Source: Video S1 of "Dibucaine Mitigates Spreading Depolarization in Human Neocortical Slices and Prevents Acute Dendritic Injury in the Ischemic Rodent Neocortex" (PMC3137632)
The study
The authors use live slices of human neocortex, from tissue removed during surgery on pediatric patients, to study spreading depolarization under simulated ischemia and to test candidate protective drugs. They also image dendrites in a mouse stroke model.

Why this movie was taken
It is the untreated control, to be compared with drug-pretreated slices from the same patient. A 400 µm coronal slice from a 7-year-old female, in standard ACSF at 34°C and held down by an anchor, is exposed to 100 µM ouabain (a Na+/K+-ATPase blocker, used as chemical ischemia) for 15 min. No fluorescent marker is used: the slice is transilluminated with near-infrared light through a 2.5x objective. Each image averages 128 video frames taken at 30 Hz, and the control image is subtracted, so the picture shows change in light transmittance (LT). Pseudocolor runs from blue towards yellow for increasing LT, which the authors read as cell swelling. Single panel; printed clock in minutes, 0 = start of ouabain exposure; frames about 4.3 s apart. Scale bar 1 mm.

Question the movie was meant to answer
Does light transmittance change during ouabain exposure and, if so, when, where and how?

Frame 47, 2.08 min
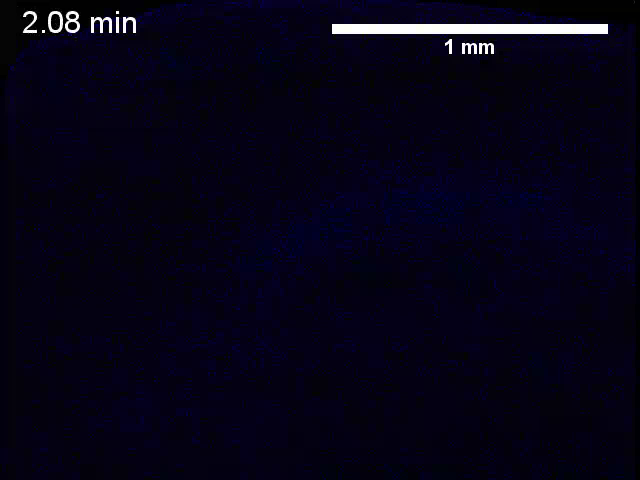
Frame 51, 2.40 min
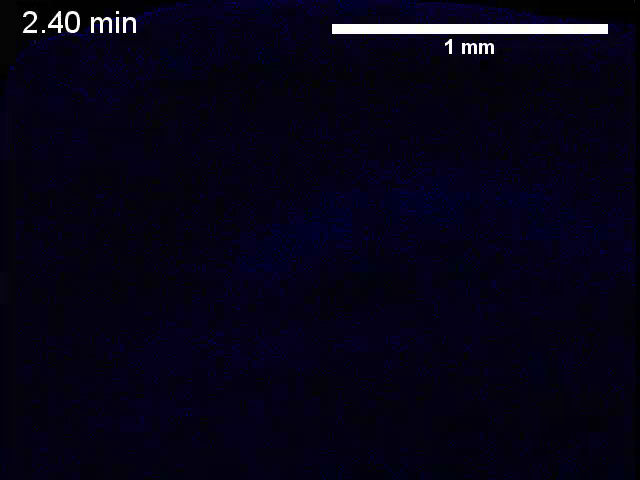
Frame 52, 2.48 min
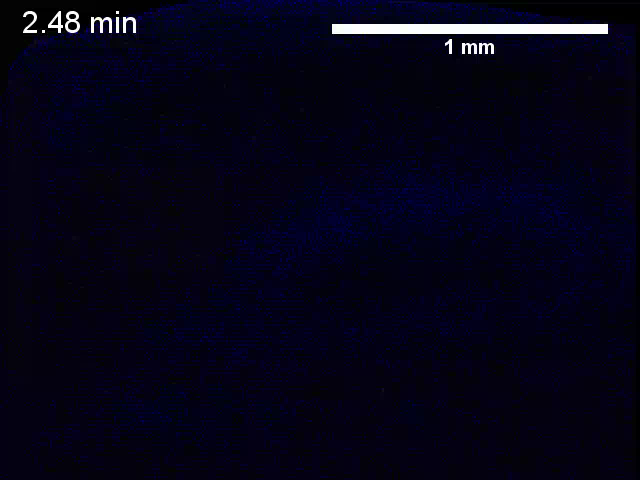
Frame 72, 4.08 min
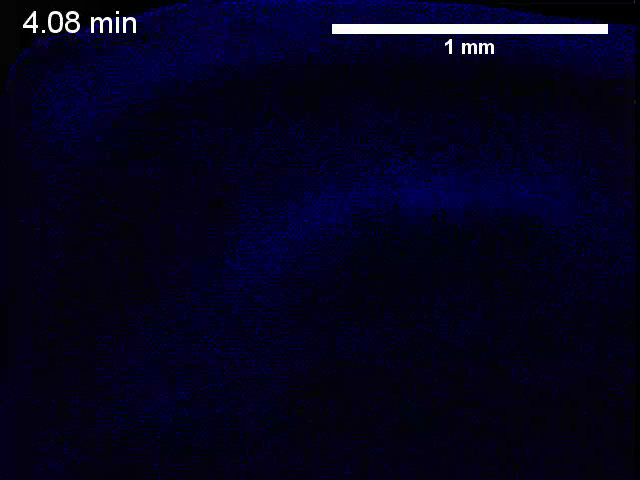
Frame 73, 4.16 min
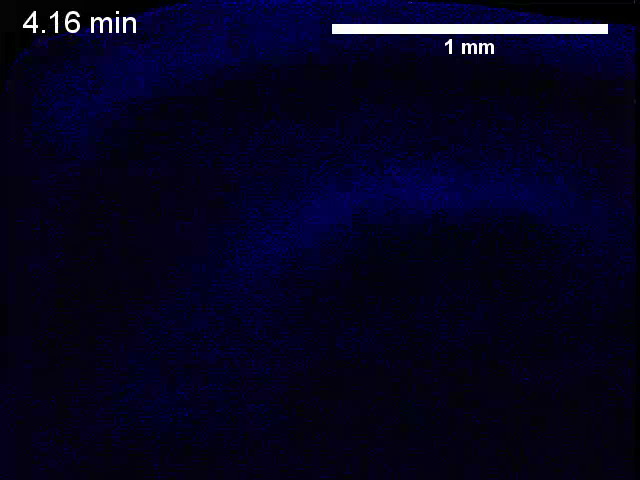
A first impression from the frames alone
A slowly swelling band marks the future ignition site about four minutes ahead. Frames: a faint transmittance rise appears in this band from about 0.9 min, stays in place, strengthens with similar curvature, and is the tissue that surges between 4.96 and 5.12 min. Knowledge: spreading depolarization needs K+ and inward current to pass a local threshold. Inference: one stratum loses ionic control early, so ignition here is set by a measurable vulnerable layer rather than a random point. The precursor could be astrocyte swelling from K+ uptake while neurons still hold their gradients. If reproducible, it would predict site and time in human cortex. One slice only, and the earliest rise is close to noise.

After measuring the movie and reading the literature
Faint early band lies near depolarization's starting point
In one of one untreated slice of a child's occipital cortex poisoned with ouabain, a thin band about 0.6-0.7 mm below the surface slowly became more transparent from about one minute, and the depolarization wave began along its upper side about four minutes later, although other zones that also brightened early did not start the wave.

What could not be tested comes first: there is one untreated slice, no ouabain-free baseline, no raw transmittance and no cell or layer marker. Generality and mechanism are open.

Ouabain blocks the sodium-potassium pump, and after minutes the cortex collapses in a depolarization seen as a surge in transmittance. Is the starting place visible beforehand? In 1 of 1 untreated slice, partly yes. The arc that ignites at 4.9-5.1 min starts rising near 0.8-1.1 min, while tissue 0.33 mm nearer the surface stays flat or falls until about 3.6 min. The difference at 1.0-1.7 min is 4.0 display units (95% CI 3.0-5.0). Growth is slow, 3-4 units/min, until about 3.2 min, then accelerates past 200 units/min. A sharp fibre line shows no clear displacement signal until about 4.7 min, and the rise passes smoothly through compression jumps.

The forecast is weaker than first claimed. At 1.1 min its match to the ignition site is not significant (AUC 0.70, p 0.07); from about 2-2.5 min it is (AUC about 0.8, p 0.02-0.05, uncorrected), about 2.5-3 min ahead. With a wider ignition set the AUC was only 0.59 early and 0.66 mid. The early peak is about 0.1 mm deeper than the arc and shifts toward it. Tissue 0.16 mm deeper was even brighter than the arc until about 2.7 min but never surged. The subpial zone brightened from about 2.5 min but did not ignite first, and it was left out of the scoring, which flatters the result. Early brightening is not sufficient for ignition.

Neither dibucaine movie (0 of 2) has the early arc. Both show later, patchy rises before ignition, weak evidence because drug, threshold and image edges differ. An OGD slice in Fig 1A ignites as a round focus.

The best explanation is depth-selective swelling in or beside a vulnerable layer. Layer 4 is a guess from occipital origin and depth. Astrocyte swelling and early ionic failure are untested. Static optics remain the main rival, since the bright field changes from light to dark near the arc.

The paper displays the faint band in Fig 2A at 5:00 but does not plot or discuss it in passages read. The nearest opened paper, PMC5736969, shows layer 4 ignition in rat barrel cortex; slow optical precursors are known in hippocampus. What remains new is one human example, not found in nine searches.

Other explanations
1. Static optics or focus (about 20%). For: Fig 2A bright field has a light-to-dark transition near the arc and the movie is described as an unnormalised difference. Against: gain alone predicts brightening of the whole light zone, not a ridge with a flat or falling zone above it. Not excluded without raw T_cont.
2. Tissue or lamp drift (about 5%). Against: no clear early fibre-line signature and opposite signs in neighbouring strata. The fibre line is about 0.8 mm deeper than the arc, so local movement at the arc is not fully tested.
3. Uneven ouabain access (about 5%). For: none direct. Against: laminar shape. Untested.
4. Compression or pseudocolour (under 5% for the band after 1.7 min; about 15% for the exact 0.9 min onset): changes are a few grey levels and frames are blocky.
5. Foot of the depolarization itself (about 10% for the whole signal; likely for the part after 3.5 min). Against for the earlier part: the slow 3-4 units/min phase lasting to about 3.2 min.

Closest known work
Nearest opened: PMC5736969, rat barrel cortex, OGD. Same: depolarization starts and spreads preferentially in layer 4 by LFP and light transmittance; a progressive transmittance increase before it in L4 under raised K+. Differs: rat, OGD; in the passages read, no map of a slow band minutes ahead compared with the ignition site. It also cites layer 2/3 preference in other cortex.
PMC3430631 (opened): rat hippocampus; reflectance falls before hypoxic SD, attributed to swelling. Same: slow optical precursor. Differs: hippocampus, hypoxia, no site prediction in passages read.
PMC6305551 (opened): barrel cortex edema starts with or after aSD. It concerns slice volume and runs against tissue-wide swelling beforehand.
PMC6793239 (Basarsky 1998): not available.
Left as new: a mid-depth early band near the later ignition arc in one human slice under ouabain.

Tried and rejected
Exactly fixed band: rejected, the peak shifts about 0.1 mm. Unique early stratum: rejected, subpial and deeper tissue also rise. Site prediction four minutes ahead: not significant (p 0.07). Drift: a first fibre-line fit failed (residual 20 px) and was refitted (1.1 px). Codec steps at frames 52 and 82 do not create the trend. A first scoring script failed on printing and was rerun with the 1 uM threshold lowered.

